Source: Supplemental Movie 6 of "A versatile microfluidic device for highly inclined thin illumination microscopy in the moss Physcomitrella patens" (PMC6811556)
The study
The authors test shallow PDMS microfluidic channels for culturing and imaging living moss tissue, including high-resolution microtubule imaging, adding and washing out compounds, and filming over days.

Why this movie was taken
It is the low-magnification overview for the long-term imaging test. Young gametophores (leafy shoots) were cut into small pieces in liquid medium, injected into the device and imaged immediately, without drug or liquid flow. The moss line expresses GFP-tubulin under the native GCP4 promoter (green, microtubules) and histone H2B-mRFP (magenta, nuclei). There is a single panel. The sample was kept in cycles of 4 min light and 1 min dark. The legend gives a single focal plane every 5 min; the printed clock runs from 00:00 to 49:50 (h:min), and the file appears to contain repeated frames, so distinct frames may be about 10 min apart. The microscope mode for this overview is not clearly stated. Scale bar 100 µm.

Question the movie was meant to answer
What do the cells of an excised gametophore piece do over about two days in the device, which cells change, where and when?

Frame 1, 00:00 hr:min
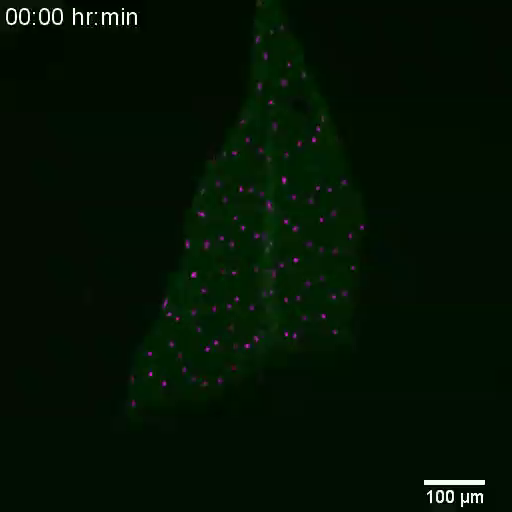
The system is a detached moss leaf, cut from a young gametophore and now living alone in a shallow channel. *Physcomitrella* leaf blades are known to be one cell thick with a multilayered midrib, so almost every cell touches the medium and can be followed individually. In an intact shoot these are differentiated photosynthetic cells that have largely stopped dividing. In other work, excision makes cells facing a cut re-enter the cell cycle and become chloronema stem cells, which elongate by tip growth and divide to form filaments, usually over one to two days. The movie asks which cells of this piece take that route, and when.

For now the leaf looks quiescent. H2B-mRFP marks small, separate nuclei spread across the blade, as expected for one per cell, with no recognisable mitotic figures at this magnification. GFP-tubulin is low and diffuse, slightly stronger along the midrib, where thicker tissue probably adds signal; individual microtubules are not resolved, and chlorophyll may contribute. The outline is smooth, with no outgrowths. The broad, ragged end is probably the cut base. Its outermost rim has faint signal but few nuclei, perhaps because severed cells lost their contents, though defocus could also explain this. The intact cells just behind it are the ones to watch.

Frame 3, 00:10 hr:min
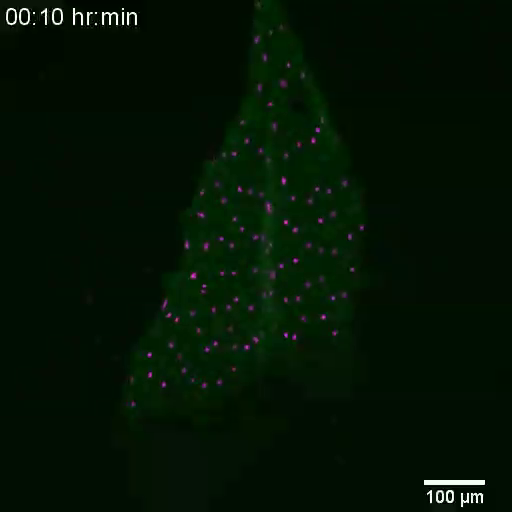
The leaf cells remain essentially quiescent ten minutes into the recording. Nearly every H2B-mRFP nucleus can be matched to its earlier position, including those just behind the cut base, and no cell bulges from the margin. GFP-tubulin shows no convincing local rise. In other work, wounding triggers signalling within minutes, but neither marker reports that directly. Reprogramming through new gene expression, wall loosening and cell-cycle re-entry takes many hours, so this stillness is expected and does not show that the cells are unresponsive.

One oddity lies away from the cut, between midrib and margin in the half of the blade with the longer basal corner. A nucleus that was a single spot at 00:05 looks like two at 00:10, about 8–9 µm apart. It is probably not a division: the second spot appears fully formed in one five-minute step, with no condensed plate and no local GFP-tubulin gain that would mark a spindle, and the image of each nucleus is only a few pixels wide here. Mature leaf cells are also reported to be arrested late in S phase until they reprogram (PMC5432521).

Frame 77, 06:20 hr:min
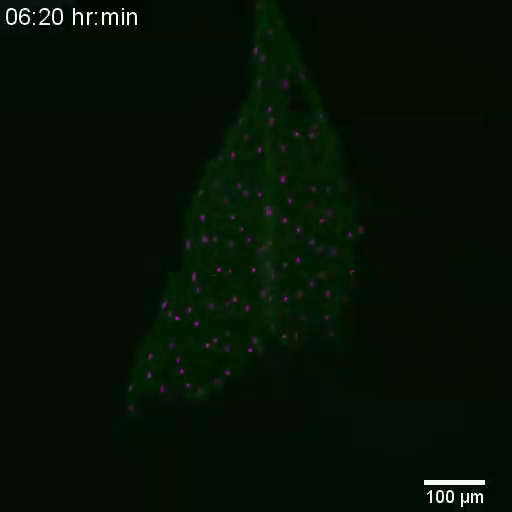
The leaf cells are still in the lag between wounding and any visible change of fate. Over six hours no cell bulges from the cut or the margin, no division is recognisable, and the number and spacing of H2B-mRFP nuclei stay broadly the same. Reprogramming may be under way, but these markers would not show it.

The clearest activity is slow nuclear movement. Two neighbouring nuclei behind the longer basal corner shift about 10 µm toward the cut, mostly in the first two hours, then largely stay there. Such migration, probably cytoskeleton-driven, could be early polarisation toward the wound, but about half of the nuclei shift by 5 µm or more, some by 15 µm or more near the midrib and tip, and in different directions. General repositioning is therefore the simpler reading.

The faint, nucleus-poor rim at the base keeps about the same signal until 06:15. The drop at 06:20 affects the leaf in a single step, so it is an imaging change and shows neither cell death at the rim nor lost expression elsewhere.

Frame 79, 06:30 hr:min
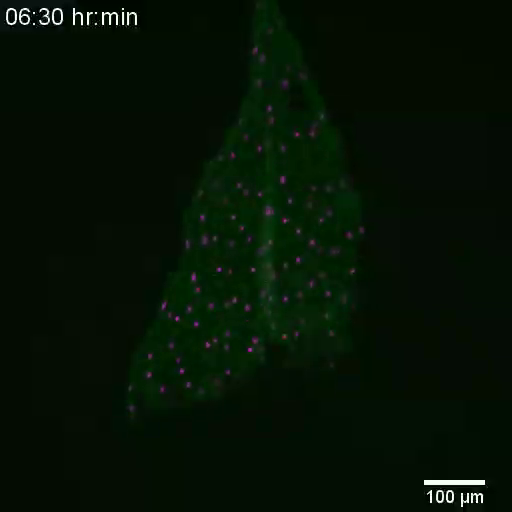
The leaf cells show no convincing change over these ten minutes, and the piece is still in its lag phase. H2B-mRFP nuclei, including the pair that had shifted toward the cut behind the longer basal corner, keep their places, so that early movement has not resumed. No cell bulges from the cut or margin, and no division can be recognised.

GFP-tubulin looks stronger along the lower midrib and the shorter basal corner, but the gain appears in one five-minute step, spans many cells at once, then holds, and brings the signal back to the level held before 06:20. New tubulin synthesis would build more gradually, so this is an image refresh rather than expression.

Part of the faint, nucleus-poor rim at the shorter corner is visible again with it. The rim's scarcity of nuclei remains compatible with severed cells, but their fate is unresolved.

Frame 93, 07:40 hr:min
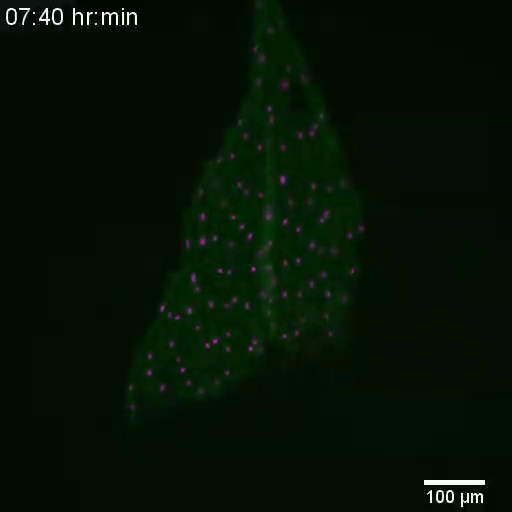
The leaf cells remain in the lag phase seventy minutes on. No cell bulges from the cut or the margin, no division can be recognised, and most H2B-mRFP nuclei can be matched to their earlier positions. The pair behind the longer basal corner still holds its place.

A few nuclei elsewhere move within their cells. One beside the lower midrib shifts roughly 7–8 µm away from the cut, while the signal on the mid-midrib shifts a similar distance toward it. Such mixed directions look more like ordinary cytoskeleton-driven repositioning in living cells than a coordinated polarisation toward the wound. Several nuclei brighten or dim without moving, which probably reflects depth in the single focal plane or image quality rather than chromatin change.

GFP-tubulin in the intact cells of the shorter basal corner stays level, so no tubulin accumulation is under way there. A faint nucleus in the rim beyond them disappears from view, but loss of focus could explain this as well as cell death.

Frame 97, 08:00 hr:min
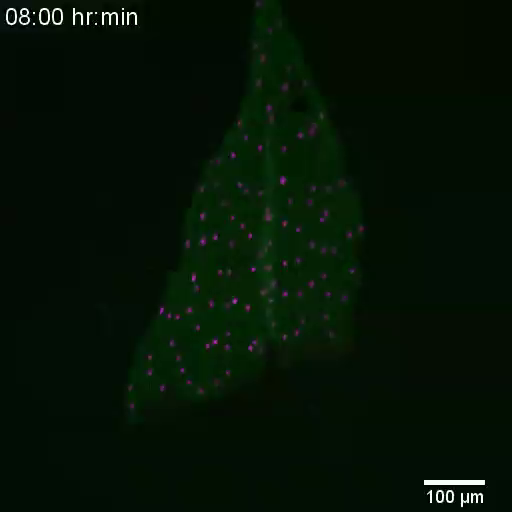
The leaf cells stay in their lag phase over these twenty minutes: no cell bulges from the cut or the margin, no division is recognisable, and the H2B-mRFP nuclei keep their places, including the pair behind the longer basal corner. Eight hours after the start, any reprogramming is still below what these two markers can show.

Many nuclei look sharper and GFP-tubulin looks more even across the blade, but this happens at once, in a single step, and in cells with different positions and probably different fates, so it is an image refresh rather than expression. The brightness changes I earlier put down to nuclear depth may therefore be partly this effect.

A roughly cell-sized gap near the leaf tip, just inside one margin, lacks both markers in both frames. It may be a dead or missing cell, or a small tear. If so, its neighbours also face a wound and are worth watching, though none has responded yet.

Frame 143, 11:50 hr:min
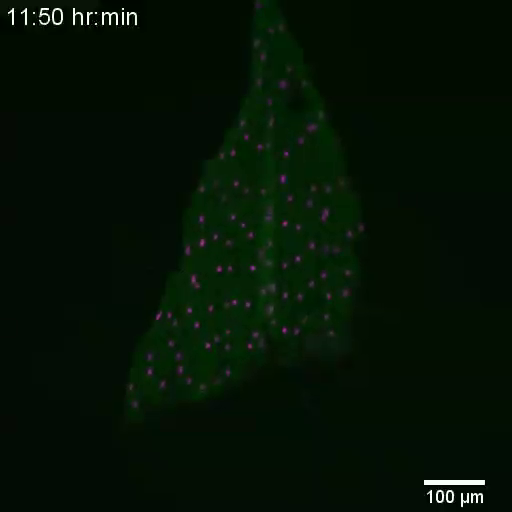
The leaf cells remain in the lag between wounding and any visible change of fate at almost twelve hours: no cell bulges, no nucleus clearly divides, and GFP-tubulin shows no lasting rise in an intact cell.

Nuclei are still being repositioned. Close to the cut, one H2B-mRFP nucleus on each side of the midrib moves roughly 9–11 µm away from the wound. The one in the shorter-corner half moves gradually, mostly within the first two hours, then stays put and looks brighter. The cytoskeleton probably drives these shifts. They might prepare a cell for reprogramming, but two nuclei near the longer side margin move about 11–12 µm toward the base, and one beneath the tip moves tipward. This weakens my suggestion of early polarisation toward the wound. The brighter nucleus could have moved into focus, so it is not evidence of DNA replication.

The gap near the tip persists, supporting a missing or dead cell or a tear. Its neighbours have neither grown into it nor divided.

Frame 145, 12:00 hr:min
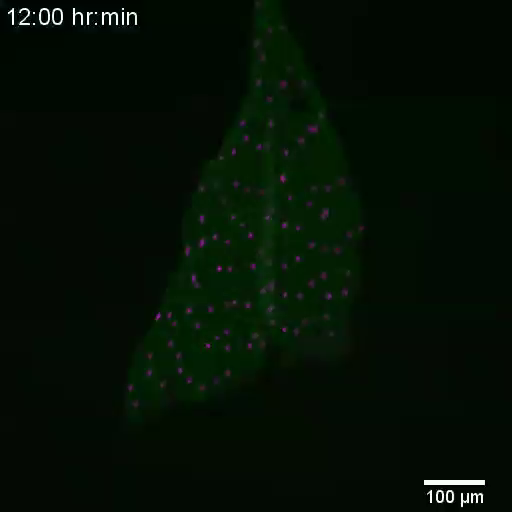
The leaf cells show no convincing change over these ten minutes and remain in the lag between wounding and any visible change of fate. The H2B-mRFP nuclei keep their places, including the one in the shorter-corner half that had moved away from the cut, so that repositioning appears to have ended. No cell bulges from the cut or the margin, and none has grown into the gap near the tip.

Two elongated H2B-mRFP signals, one just basal to that gap and one farther down the same half of the blade, look like possible divisions but do not separate. In other moss cells, anaphase pulls chromosomes apart within minutes, so two close nuclei or one elongated nucleus is likelier.

Many nuclei change in sharpness or brightness, and GFP-tubulin shifts slightly, in one leaf-wide step. This is probably another image refresh, not a change in chromatin or tubulin.

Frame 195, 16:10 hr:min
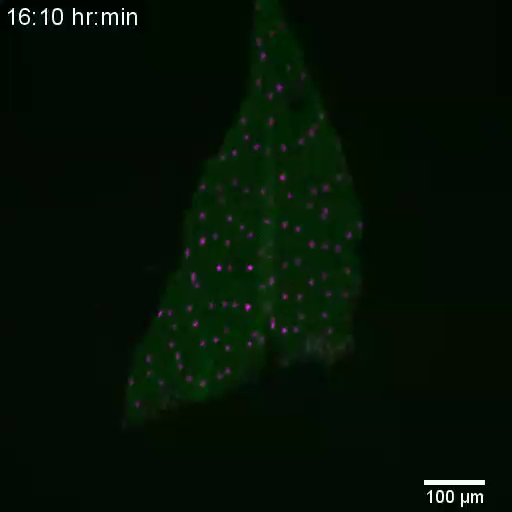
The leaf cells still show no outgrowth or recognisable division at 16 hours, but one group just behind the cut in the longer-corner half may be the first to respond. Its GFP-tubulin, level with mid-blade at noon, is about 20% above it by 16:00 and gains gradually, while other basal regions change by only a few per cent. This could be early tubulin or cytoplasm build-up in wound-facing cells, although a small focus tilt could contribute.

Two H2B-mRFP nuclei beside the midrib in the same half also brighten while almost stationary. One roughly doubles between 14 and 16 h; the other fluctuates. New histone before division or movement into the focal plane could both explain this. At the cut end of the midrib, a nucleus becomes bright and elongated and shifts roughly 10 µm toward the wound, mostly between 14 and 15:30, without splitting, so this is probably repositioning.

The nucleus-poor rim at the shorter corner gains a grainy signal in both channels, more consistent with autofluorescence from damaged cells than with tubulin accumulation. The cells behind it have not bulged.

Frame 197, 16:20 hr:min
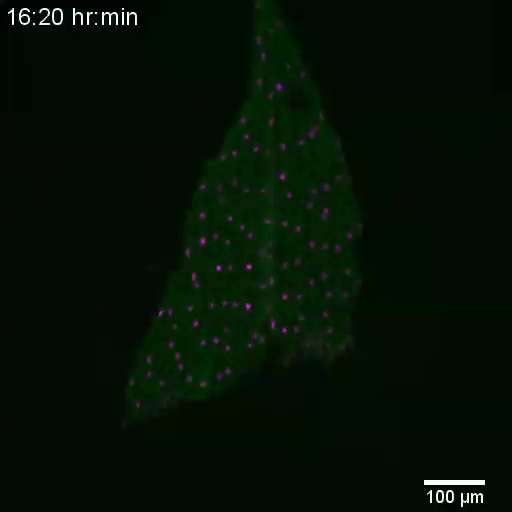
The leaf cells show no convincing change over these ten minutes and remain in the lag before any visible change of shape. No cell bulges from the cut, the margin or the gap near the tip, and the H2B-mRFP nuclei essentially keep their places.

The two bright nuclei beside the midrib in the longer-corner half stay bright and single. Having brightened over hours without dividing, they are unlikely to be in mitotic condensation, which in other moss cells lasts only minutes, so I would now set that explanation aside. A slower rise in histone content before division, or a position nearer the focal plane, remains possible. The elongated nucleus at the cut end of the midrib also stays unsplit, supporting repositioning over anaphase.

The grainy signal in the shorter-corner rim drops by about 15% in one step, as fine texture changes across the whole leaf. This is an image refresh: the rim stays well above its noon level in both channels, so a slow gain of autofluorescence in damaged cells remains the better reading.

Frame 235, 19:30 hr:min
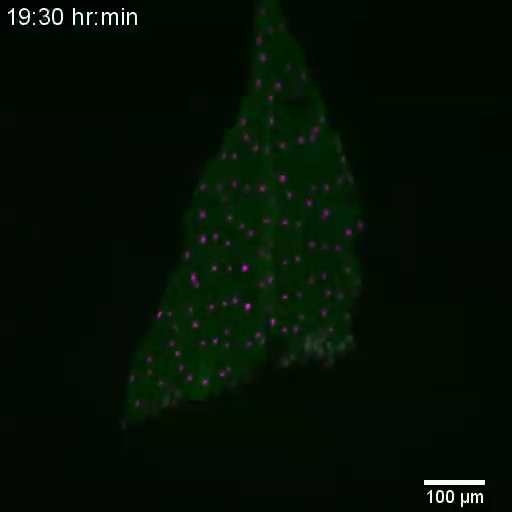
The cells at the edge of the leaf change most over these three hours, and the change looks mainly like damage. The nucleus-poor rim at the shorter basal corner keeps growing grainier and gradually brighter in both channels. Weaker patches appear at the longer corner and along the upper margin of the shorter half. Signal in both channels, without discrete nuclei, fits autofluorescence from dead or dying cells, probably browning walls and degraded chlorophyll, better than new GFP-tubulin.

The intact patch just behind the cut in the longer-corner half behaves differently: only its GFP-tubulin rises, to about 30% above mid-blade, as a smooth signal around a nucleus. That supports a slow response of living wound-facing cells.

No intact cell has bulged or visibly divided. The upper of the two bright H2B-mRFP nuclei beside the midrib drifts about 8 µm toward the side margin and stays bright; the lower stays in place. Moving without losing signal makes a chance focal position somewhat less likely, but does not establish cell-cycle re-entry. The elongated nucleus at the cut midrib becomes more compact and remains single, again against anaphase.

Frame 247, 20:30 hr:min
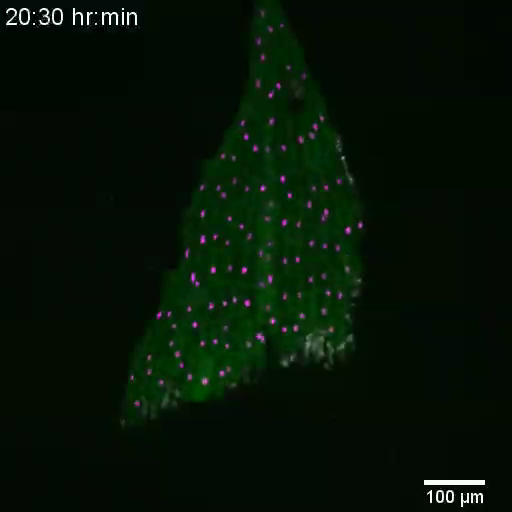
A small group of wound-facing cells behind the cut, in the longer-corner half, now stands out clearly as the first intact region with raised GFP-tubulin. It goes from about 1.3 to 1.7 times the mid-blade level over the hour and is clearest at 20:30, while most of the blade changes less. It surrounds a bright H2B-mRFP nucleus and lies where other work would predict reprogramming. The cells are probably making more tubulin or denser cytoplasm before tip growth. Chlorophyll or a local tilt in focus could contribute, but the rise continues one that was already gradual. None has bulged or visibly divided.

Nuclei across the leaf sharpen together at 19:35, so this is an image refresh, and part of the patch's gain comes in that same step. The upper bright nucleus beside the midrib no longer outshines its neighbours, which weakens my suggestion that its brightness marked cell-cycle re-entry; the lower one remains bright.

The grainy two-channel signal persists in the shorter-corner rim and upper margin, still fitting damaged or dead cells. Similar faint signal lies just tipward of the gap.

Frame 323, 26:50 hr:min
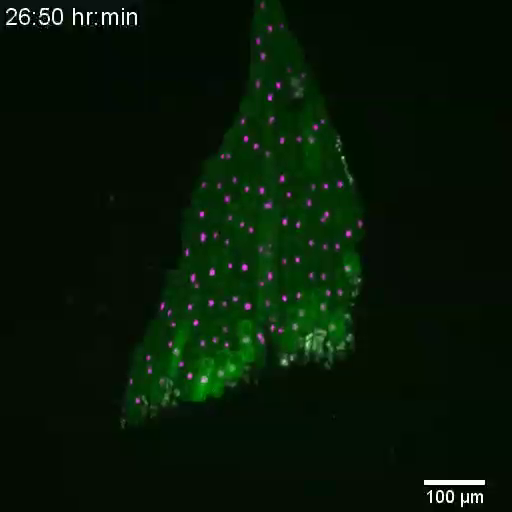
The living cells behind the wound now respond as a zone. The patch in the longer-corner half persists, becomes clear by about 23:40, and then spreads along the cut. By 26:50 GFP-tubulin is also high in shorter-corner cells behind the damaged rim, in a cell beside damaged tissue at the side margin, and weakly in a cell just basal to the tip gap. The signal is smooth, follows cell outlines and surrounds intact nuclei, unlike the grainy rim, so these cells are probably activating the GCP4 promoter and making more tubulin.

Their nuclei also enlarge: the H2B-mRFP area is roughly 60–100 µm² where it can be separated, against about 48 µm² in quiet cells. Leaf cells are known to expand their nuclei while reprogramming (PMC5432521), although overlapping GFP signal may add to the apparent size. None has visibly divided, and no cell bulges, so activation precedes outgrowth here.

The response is uneven: some strong cells lie a few cells behind the edge, while neighbours stay dim. The two bright nuclei beside the midrib sit in cells without this rise, so their H2B brightness was a poor predictor of reprogramming.

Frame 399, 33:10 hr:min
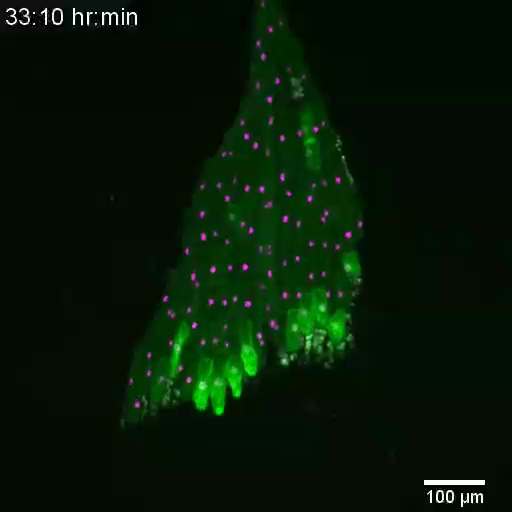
The activated cells now take two routes: some start tip growth, and one divides in place. Four wound-facing cells in the longer-corner half round outward, those nearer the midrib at about 29–30 h and the outer two by 31–32 h, then push narrower tips into the medium, with the longest about 25 µm past the old edge. Their GFP-tubulin concentrates at the wound-facing ends while their rears become hollow outlines, so cytoplasm is probably gathering behind the tip and the vacuole filling the rear. Their nuclei follow by 10–15 µm, and none divides. This fits early chloronema stem cells, with outgrowth preceding division.

The cell just basal to the tip gap does the opposite. Its GFP-tubulin collapses into a compact spindle-like body around the nucleus from 29:50, becomes a broad disc by 30:40 like a phragmoplast, and by 31:20 two H2B-mRFP nuclei lie either side of a bright transverse band, which persists as a new wall. This is the first clear division, without any bulge. Loss of a neighbour, not only the main cut, thus seems sufficient for activation.

Shorter-corner cells brighten strongly but remain behind the damaged rim.

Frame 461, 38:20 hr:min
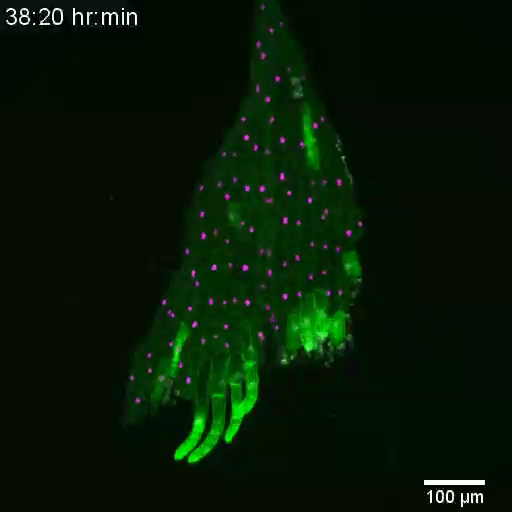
Three of the four wound-facing cells have now become dividing filament apical cells, and all four tip-grow at roughly 17–18 µm/h. Between 35:00 and 36:00 GFP-tubulin gathers into a dense transverse body behind each of three tips, H2B-mRFP signal separates to either side within minutes, and a sharp, flat boundary then stays put while the tip advances. That sequence is mitosis followed by a new cross wall. The division is unequal in content: the tip cell keeps most of the cytoplasm, while the rear cell is left pale and vacuolated with thin strands. The filament nearest the longer corner keeps one nucleus behind a diffuse dense region and no boundary, so it is still undivided. Outgrowth therefore precedes division here, by about five hours or more.

Transverse walls fit chloronema, but this speed is closer to that reported for caulonema, so filament identity remains open. The filaments curve the same way, perhaps following light or channel geometry.

Shorter-corner cells brighten, and by 37:30 one pushes into the dead rim, so that rim delays growth but does not block it. The divided cells near the tip gap brighten without growing out. One mid-blade cell, next to no visible wound, also reaches about 1.7 times its surroundings, while most of the blade stays quiescent.

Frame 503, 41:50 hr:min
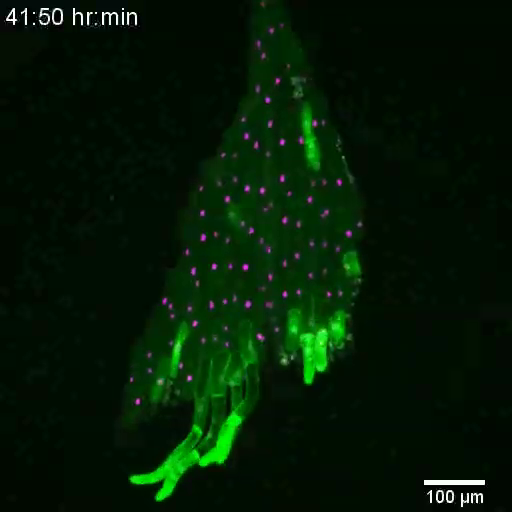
The filament tip cells keep growing and dividing. The two leading tips advance about 20–25 µm/h. The one nearest the longer corner divides for the first time at about 38:40–39:00: a dense GFP-tubulin body forms, a daughter nucleus is left behind it, and a sharp boundary follows. Its neighbour gains a boundary near 40:30 while its old wall remains near the leaf edge, so this is a second division some five and a half hours after the first, leaving a cell about 100 µm long. The overlapping filaments nearer the midrib gain a similar boundary by 41:50. In other work subapical caulonema cells average about 116 µm and chloronema cells about 76 µm (PMC3476433), so length and speed lean toward caulonema-like behaviour, but do not settle identity.

The shorter-corner cells catch up: two clear the dead rim, the longer advancing about 55 µm. They divide at about 40:10 and 41:30, after some 30–40 µm of outgrowth, so here too outgrowth comes first, only with a shorter delay.

After 40 h the leading tips diverge, weakening my idea that light or channel geometry imposes one direction. Cells at the tip gap and side margin stay bright without outgrowth, and most of the blade remains quiescent.

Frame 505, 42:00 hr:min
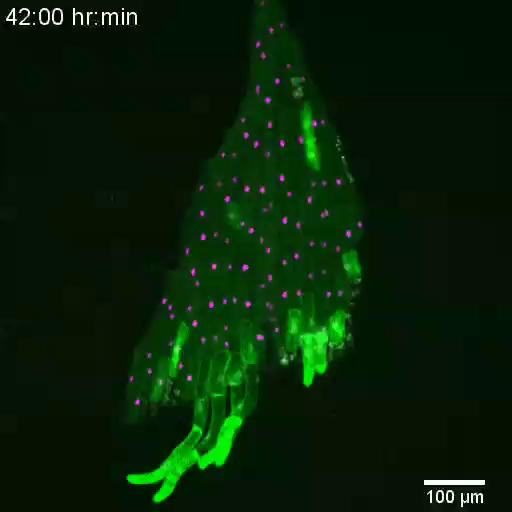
The filament tip cells simply keep elongating over these ten minutes. The two leading tips each advance about 5 µm and the longer shorter-corner tip about 3–4 µm. These steps are near the measurement limit, but they fit the recent rates and the expected addition of new wall at the apex. The GFP-tubulin boundaries behind the dense tip cells stay put, as cross walls should, and no new division is recognisable.

In the leading filament nearer the longer corner, a faint transverse line at the old leaf edge is now easier to see. It is probably the edge of the parent leaf cell's wall where the filament emerged, not a second cross wall: only one rear daughter nucleus is visible, between this line and the single wall made about three hours ago.

The two emerging shorter-corner cells seem to merge and lose internal contrast, but nuclei and texture change across the whole leaf in the same step. This is an image refresh, not cell fusion or tubulin loss. Cells at the tip gap and side margin still do not grow out, and most of the rest of the blade stays quiescent.

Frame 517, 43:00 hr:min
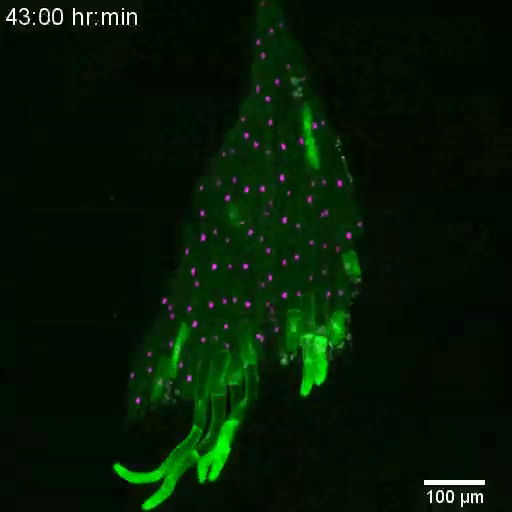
The filament apical cells keep tip-growing at full pace, with cytoplasm carried forward with the tips. Over the hour the two leading tips advance about 28 and 23 µm, while their rear GFP-tubulin boundaries stay put, so extension is confined to the apex. The tip cells pale toward their rears, probably as vacuole fills the space behind the moving cytoplasm. Both leading tips also turn toward the longer-corner side. New wall is probably being added asymmetrically at the apex, but the cue is unknown.

The filaments nearer the midrib separate into two distinct tips, each roughly 20–30 µm farther out. The two shorter-corner cells gain about 15–20 µm and again show a gap between them, supporting my view that they had not fused.

No new division is visible, as expected this soon after the last round. The faint line where the leading filament leaves the leaf does not sharpen like a cross wall. Bright cells at the tip gap and side margin still do not grow out.

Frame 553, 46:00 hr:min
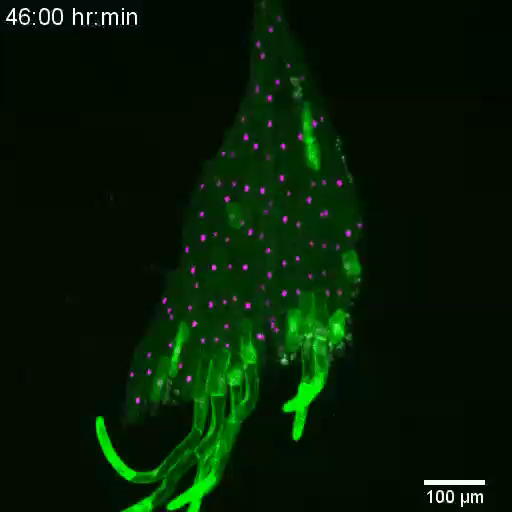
The filament tip cells complete another round of growth and unequal division. The leading tip nearest the longer corner adds about 85–90 µm, close to 30 µm/h, and bends back alongside the leaf. At about 45:30 a dense transverse GFP-tubulin body, then a boundary, separates its tip cell from a pale cell roughly 130–140 µm long. Its neighbour divides at about the same time. The leading shorter-corner filament pales behind from about 44:15 and gains a wall by 45:45; the second shows no fixed boundary yet. Successive divisions in one filament are about five to seven hours apart, suggesting a repeating apical cell cycle, though individual chromosomes are not resolved.

The sideways tip appearing in the shorter-corner pair from about 45:15 is probably the second filament crossing the first, although a branch is possible. Several tips now turn toward the longer-corner side, so a shared cue is again possible, but their unequal bending argues against simple alignment.

Some parent cells near the cut brighten again, perhaps refilling with cytoplasm. Most blade cells remain quiescent, though the mid-blade cell keeps GFP-tubulin at nearly twice its surroundings while its outline fluctuates.

